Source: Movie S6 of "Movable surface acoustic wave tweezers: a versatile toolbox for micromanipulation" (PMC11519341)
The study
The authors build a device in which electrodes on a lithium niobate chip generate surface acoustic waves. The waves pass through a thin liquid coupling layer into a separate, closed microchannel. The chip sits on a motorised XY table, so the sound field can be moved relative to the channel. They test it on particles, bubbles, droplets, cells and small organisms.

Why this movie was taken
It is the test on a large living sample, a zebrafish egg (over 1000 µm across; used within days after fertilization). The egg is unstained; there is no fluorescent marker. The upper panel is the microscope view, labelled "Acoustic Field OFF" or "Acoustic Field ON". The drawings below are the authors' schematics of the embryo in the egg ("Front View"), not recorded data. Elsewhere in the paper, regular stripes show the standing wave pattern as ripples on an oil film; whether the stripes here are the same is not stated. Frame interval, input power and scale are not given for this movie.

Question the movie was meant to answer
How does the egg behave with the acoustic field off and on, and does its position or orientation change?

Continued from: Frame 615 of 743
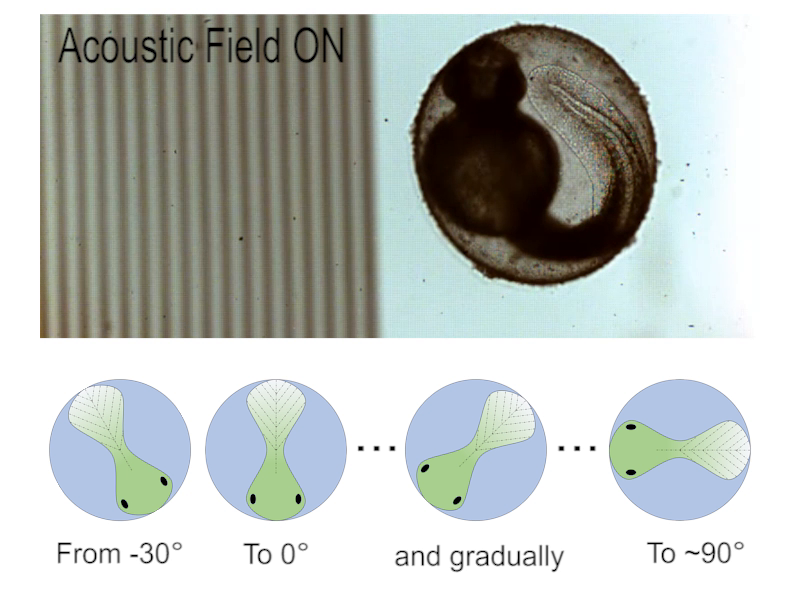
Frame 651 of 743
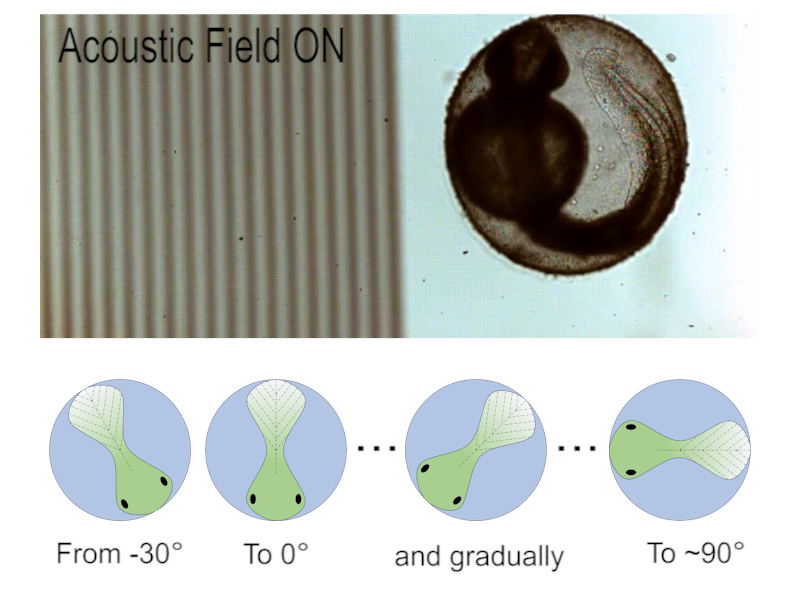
The egg keeps pace with the advancing sound source, pivoting as before while it rolls a little further. It moves away from the electrodes by about one-eighth of its diameter, slightly more than the chip, so the source following close behind probably sustains the push. Its sideways drift toward the head side occurs mostly early and then fades.

The embryo's head swings another 8° or so away from the electrodes. The window between yolk and tail widens, and the tail appears narrower as it nears the chorion's leading rim, as expected if an upper-lying tail rolls forward. Refractile spots also emerge from over the yolk into the window. The tail tip separates from the head, but the bend keeps its shape, so coiling is not needed, though slight uncurling cannot be excluded.

A refractile particle appears at the chorion's leading shoulder, stands clear of the outline, and then stays about the same distance from the egg as the egg moves on. It is probably the spot that earlier rode forward over the perivitelline fluid and had just reached this rim, stuck to the outside of the chorion and carried round by rolling. It therefore supports whole-egg rolling and gives no evidence for streaming; other specks stay still.

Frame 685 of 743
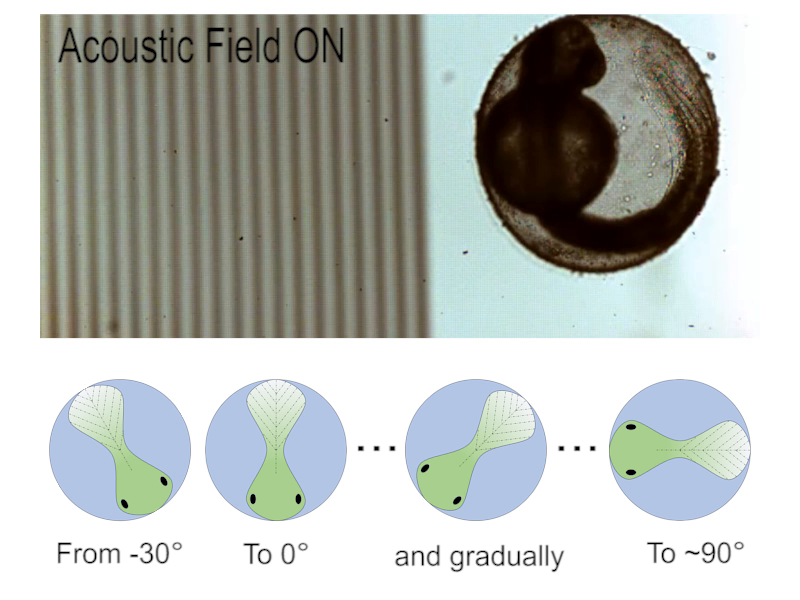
The sound source keeps chasing the egg, which rolls steadily ahead of it and carries the embryo round gradually. The egg advances about one-eighth of its diameter, the chip about one-tenth. Refractile spots travel roughly one and a half to two times as far as the outline, so rolling continues. The chorion pivots only about 5° in the view, continuing the recent turn more weakly.

The head slowly loses its symmetry. Over the interval one lobe, probably an eye, turns out of profile while the other bulges farther toward the tail, and the tail tip edges outward and fades against the chorion's leading rim. These changes build up alongside the egg's advance, without a sudden step, as expected if the head is turning with the rolling egg. The tail's curl is preserved.

Passive turning therefore explains both the travel and the changing pose. The view shows no separate twitch or slip of the embryo inside its envelope, though a slow lag between them would be hard to detect here.

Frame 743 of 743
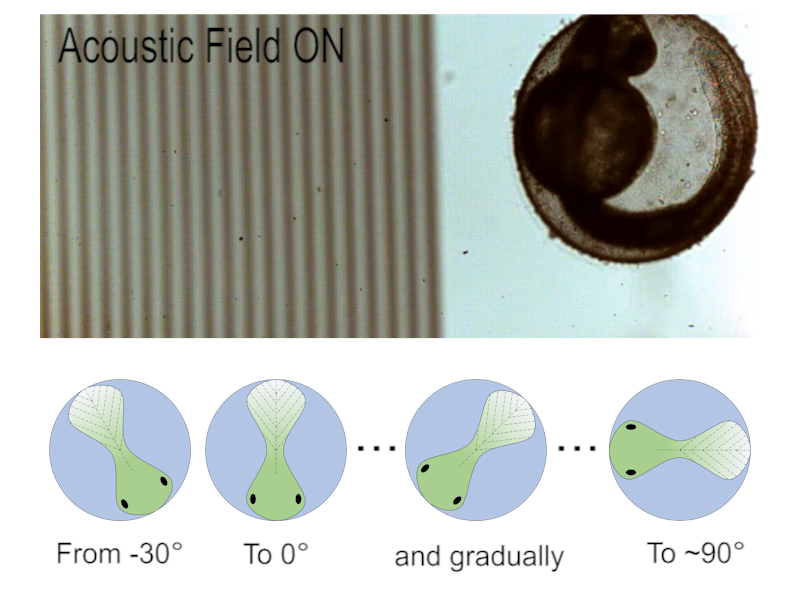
The egg ends the movie still being pushed and rolled away from the electrodes. It advances about one-seventh of its diameter, while the chip adds only about one-twentieth, mostly early on. The egg keeps going afterward, so the sound, not chip travel, is the direct drive; a small late drift toward the head side again suggests an off-centre force.

Refractile spots travel about one and a half times as far as the outline, and the upper-lying tail tip also outruns it. The tail now lies in profile against the leading rim, with a broad fluid window separating it from the yolk. The head's asymmetric lobe keeps growing in profile, gradually and together with the yolk's turn, so this is continued rolling of the embryo with its egg rather than a twitch.

The tail's final place, on the flank opposite its starting side, is qualitatively consistent with the authors' drawn change from −30° to ~90°, about 120° in all, but this view cannot measure it. The field is still on, so whether this pose survives the recoil seen earlier is untested.

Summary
A zebrafish embryo lies curled around its yolk inside a fluid-filled chorion, and the sound field moves the whole egg along the channel. No frame interval is given, so times are frame numbers. The egg rested with the field off (frame 61), then left its place and rolled when the field came on (by 121). It recoiled partly and stopped after switch-off (by 207). Further pushes followed (by 289–297, 413–437, 555–743), with recoils seen around 383 and 503–555. The egg ended about two diameters from its start.

Rolling carried the tail from one flank of the yolk, across it, to the other flank. The egg also pivoted within the view, alternating in direction, by up to about 30° at a time. Chorion and embryo turned the same way throughout. Sound probably acts through radiation force, streaming or both; a particle that came into view beside the egg (by 651) was probably stuck to the chorion, so it does not reveal streaming. The off-centre yolk and embryo probably supply a gravitational restoring torque. Moving the source closer briefly nudged the egg forward (before 503) and later restarted or sustained the advance (from about 593), which fits a push that weakens with distance.

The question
Both position and orientation change with the field on, and the movie shows this clearly for one egg. Repeated switching (61–121, 289, 413, 555) links the motion to sound, and silent chip shifts (before 207 and 289) did not drag the egg. Field off means rest or partial recoil (207, 383, 503–555), not a locked position. Field on does not always mean advance: before 503 the egg slipped back slowly under sound, then faster around switch-off.

The movie answers the rotation angle only partly. Frames 61 and 743 show the tail on opposite flanks, compatible with the authors' drawn change from −30° to ~90°, about 120° in total. It does not separate radiation force from streaming, or test whether the final pose lasts.

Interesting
1. The egg rolls back when sound stops (207, 383, 503–555), as if it partly rights itself. The dense, off-centre yolk and embryo may act as ballast. Yet the silent resting poses differ: the tail lies on the electrode-side flank at 61, over the yolk at 207 and beyond it at 383. Ballast alone should restore one pose, so friction must hold the egg part-way, or backflow contributes. Moderate to low confidence. Tilt eggs without sound, and compare recoil in density-matched medium while tracking free beads.

2. The embryo seems to turn less than its travel predicts. Two diameters without slip would give about 230°, well above the drawn ~120°. The egg may slip on the floor, or the embryo may lag inside the chorion. Between the rests near 391 and 535 the egg gained about an eighth of a diameter, worth some 15° of rolling. Allowing for the pivot, chorion spots and embryo nevertheless returned to nearly the same roll pose, which favours slip. Moderate to low confidence. Mark the chorion and image from the side, comparing live with anaesthetised embryos.

3. I saw no definite spontaneous coiling, although embryos are known to coil from about 17 hours. The embryo could be past peak coiling, anaesthetised, unwell or simply filmed too briefly. Low confidence. Record timed, staged embryos before, during and after sound, scoring movement, heartbeat and later survival.

